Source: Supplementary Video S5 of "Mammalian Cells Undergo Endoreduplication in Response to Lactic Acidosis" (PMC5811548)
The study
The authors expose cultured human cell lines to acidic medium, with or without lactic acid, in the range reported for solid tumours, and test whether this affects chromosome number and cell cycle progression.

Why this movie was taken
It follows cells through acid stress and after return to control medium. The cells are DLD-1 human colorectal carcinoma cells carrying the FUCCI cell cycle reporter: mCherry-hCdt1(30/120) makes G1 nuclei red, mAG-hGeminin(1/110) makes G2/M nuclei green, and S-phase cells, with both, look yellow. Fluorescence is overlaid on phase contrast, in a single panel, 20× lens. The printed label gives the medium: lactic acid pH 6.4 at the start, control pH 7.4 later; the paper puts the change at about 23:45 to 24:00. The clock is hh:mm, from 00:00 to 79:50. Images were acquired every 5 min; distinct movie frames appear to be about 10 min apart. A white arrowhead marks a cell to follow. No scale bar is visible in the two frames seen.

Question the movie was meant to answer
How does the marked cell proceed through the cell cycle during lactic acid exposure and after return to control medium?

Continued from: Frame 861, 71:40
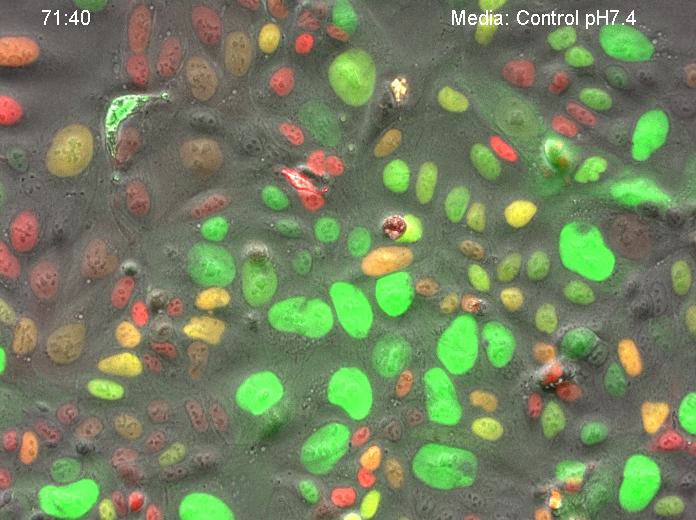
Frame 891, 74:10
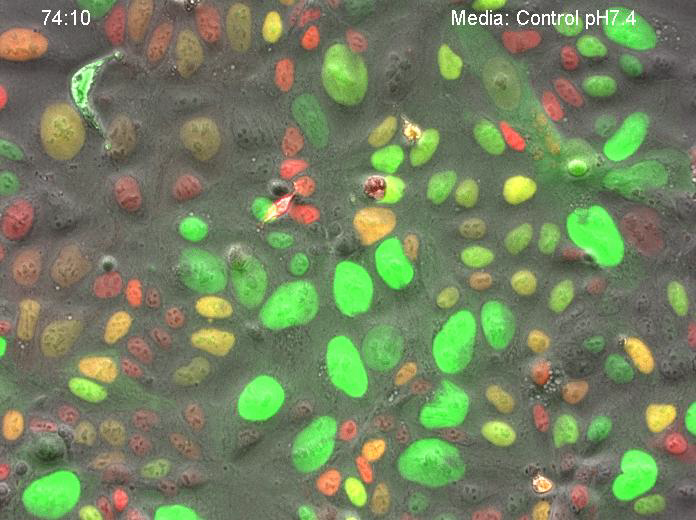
Adjacent G2 cells at pH 7.4 still enter mitosis one after another and finish promptly. Left of the Cdt1-positive remnant, one small cell spills Geminin by 72:00, contracts by 72:30 and is Geminin-negative by 73:00. Its neighbour stays compact until 73:20, goes diffuse by 73:40 and is cleared by 74:10, consistent with intact APC/C activation. A contracted right-hand cell also loses Geminin between 72:00 and 72:30, while a lower-left cell, contracted with diffuse Geminin at 73:40, has probably just entered mitosis.

Several dim Cdt1-positive nuclei at left gain relative Geminin, consistent with S-phase entry. The nucleus cupped around the remnant is Geminin-positive again, so if it descends from the earlier host, carrying the corpse did not prevent another S phase.

The collapsing upper-right cell disperses into specks, supporting death, and a new small, round Geminin-positive body nearby is unexplained. The crescent cell holds Geminin after over nine hours and is probably dead. The largest Geminin nuclei deform but stay undivided, and the followed cell and its large neighbour remain in the same prolonged Geminin-positive state.

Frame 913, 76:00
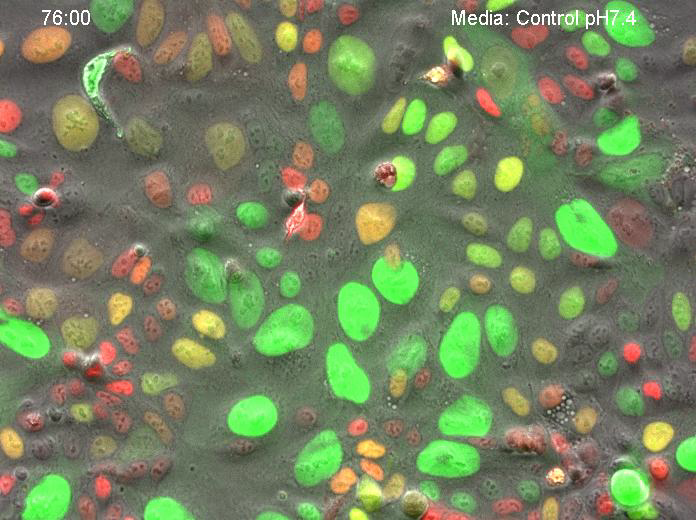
One of the very large Geminin nuclei at pH 7.4 finally leaves its prolonged G2 and enters mitosis. The heart-shaped nucleus at lower right spills its probe through the cell by 74:30, consistent with nuclear envelope breakdown, and the cell is a large sphere by 75:00. It still holds Geminin at 76:00. A doubled or larger chromosome set might keep the spindle checkpoint active longer, but DNA content is unknown. So G2 was not permanent there, although the large central nuclei, the followed cell and its neighbour remain undivided.

Mixed cells finish faster. One at right goes diffuse at 74:30 and gives two bright Cdt1-positive daughters by 75:40. Two left-hand neighbours round by 75:00 and are replaced by Cdt1-positive nuclei, with daughter number unresolved.

At the left margin, a large Cdt1-positive cell with no detectable Geminin also appears to divide, and not into two. Its nuclear signal spreads by 74:20, the cell is a sphere at 74:40 to 75:00, and by 75:20 several separate Cdt1-positive bodies surround a phase-bright centre. This looks like a multipolar division rather than death in G1, and it means Cdt1-only signal does not always place a cell in G1. The unexplained round Geminin body is replaced by dim Cdt1-positive nuclei, so it was probably mitotic.

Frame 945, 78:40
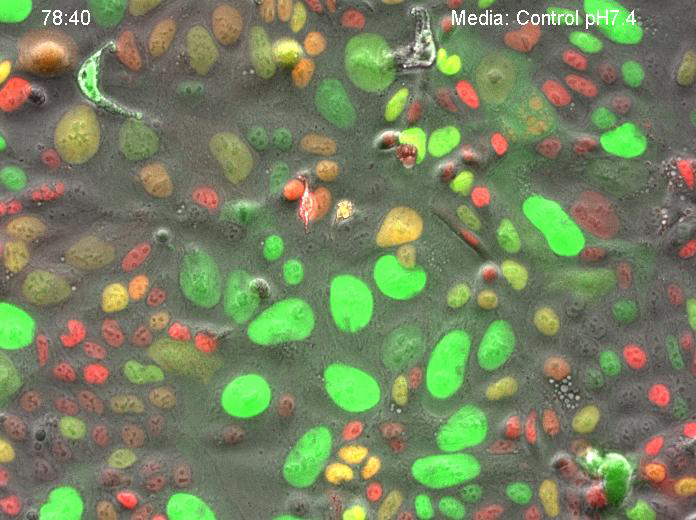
Recovering cells at pH 7.4 still finish mitosis within about an hour, but the very large cell that left prolonged G2 does not. At lower right, that sphere still holds Geminin four hours after spilling it, and between 77:40 and 78:40 it becomes irregular and lobed. APC/C has therefore not cleared the probe, consistent with prolonged spindle checkpoint arrest leading to death in mitosis, although spindle and DNA content are unseen.

Right of centre, a strongly double-positive cell goes diffuse by 77:00 and yields two bright Cdt1-positive bodies by 77:40. Its Geminin neighbour follows the same course but leaves dim ones, consistent with daughters inheriting the mother's Cdt1 level. A diffuse Geminin cell above the Cdt1-positive remnant clears its probe between 78:10 and 78:20. Below the double-positive cell's daughters, another mixed cell turns diffuse at 77:20, clears Geminin by 78:20, and its likely daughters migrate apart.

At left, one of two mixed neighbours divides by 77:20; the other turns diffuse only at 78:40. A large Cdt1-dominant upper-left cell rounds from 77:20 without resolving. The large central Geminin nuclei stay undivided, as do the followed cell and its neighbour.

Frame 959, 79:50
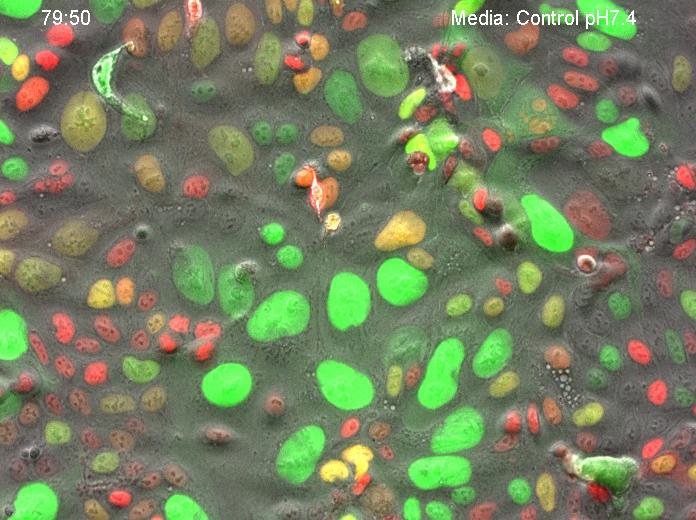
The movie ends with recovering cells at pH 7.4 still dividing, often quickly. At left, the mixed cell already diffuse at 78:40 contracts by 79:20 and gives two Cdt1-positive daughters by 79:40, consistent with abrupt APC/C clearance of Geminin at anaphase. A yellow-range cell at upper centre turns diffuse at 78:50, loses Geminin by 79:30 and leaves several Cdt1-positive bodies by 79:40. The large Cdt1-dominant upper-left cell also resolves into two bright Cdt1-positive nuclei, so its rounding was mitotic. Another Geminin cell, beside the Cdt1-positive remnant, turns diffuse at 79:10 and is probably in mitosis at the end.

The very large lower-right cell shrinks into an irregular, Geminin-positive mass over five hours after spilling its probe, strengthening death in mitosis.

The followed cell ends as one Geminin-only nucleus about twice its starting area, having never divided. It went from G1 through S in acid, lost Geminin after the return to pH 7.4, and then regained it. Its neighbour and one large central nucleus took the same route and end about three and seven times their starting areas, as Geminin-only nuclei. Extra DNA from a second round of replication is therefore likely in all three, but area is not a DNA measurement and cells that stop dividing also enlarge.

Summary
Asynchronous DLD-1 cells entered lactic acid pH 6.4 in G1, S and G2. Over nearly 24 hours many advanced towards S or G2, but I found no mitosis. Several Geminin-rich or double-positive nuclei instead lost Geminin over hours and became Cdt1-dominant while staying single (about 01:40–03:20, 15:00–18:30 and 20:00–23:40). This is consistent with APC/C-Cdh1 activating in G2 and the cells bypassing mitosis, a route described after DNA damage (PMC5418196). Others held Geminin, as if blocked before mitosis.

After return to pH 7.4, divisions began at about 25:20 and ran to about 33:50, leaving mostly Cdt1-positive nuclei, so the block was reversible in many cells. Other cells, including the followed one, still lost Geminin without dividing (about 24:00–32:00). The cohort then passed through S into G2 (34:00–52:00) and divided again from about 53:00, usually clearing Geminin within an hour of nuclear envelope breakdown. By 61:40–79:50 the population had split: many small nuclei cycled, while very large Geminin-positive nuclei rarely divided, and one such cell probably died in mitosis.

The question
The marked cell appears to bypass mitosis and then start a second cycle undivided. The arrowhead's axis runs to a Cdt1-only nucleus, so it begins in G1. In acid it gains Geminin from about 09:00 and is double-positive at the switch. At pH 7.4 it loses Geminin between about 27:00 and 32:00 with no rounding or daughters, stays Cdt1-only until about 38:30, regains Geminin, and is Geminin-only from about 55:00 to the end at 79:50, at twice its starting nuclear area. The choice of nucleus is probable, not certain, but the only close alternative, just above it, does the same earlier: it loses Geminin in acid (15:00–18:30), regains it from 34:00 and is never seen to divide. So the answer does not depend on which is meant. The movie does not show whether replication was complete before the Geminin loss, because FUCCI does not measure DNA content.

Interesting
A large central nucleus links bypass to the giant Geminin nuclei. It is double-positive in acid, loses Geminin at about 20:00–30:00, regains it by 43:00, and is a Geminin-only nucleus about seven times its starting area at 79:50. It probably re-replicated and then stalled in G2, perhaps through DNA damage signalling. The lineage is clear, the DNA content a guess, and the pH 7.4 control movie also contains a few very large nuclei. DNA quantification, chromosome FISH and γH2AX staining would test it.

Strongly double-positive cells divide promptly and give bright Cdt1-positive daughters (53:00–53:30, 57:20–59:00, 77:00–77:40), and one large Cdt1-only cell appears to divide into several bodies (74:20–75:20). So probe colour does not always give the phase. Cdt1 probe degradation may be incomplete in some cells, and daughters may inherit it. I am fairly sure of the divisions, less of the cause. EdU pulses with a PCNA reporter would test it.

A Geminin-positive nucleus curves around a Cdt1-positive remnant, and that cell enters mitosis at 55:40–56:40. A cell may therefore cycle while carrying a corpse, which could disturb cytokinesis. Engulfment is only moderately likely; confocal stacks with membrane and lysosome markers would distinguish it from overlap.

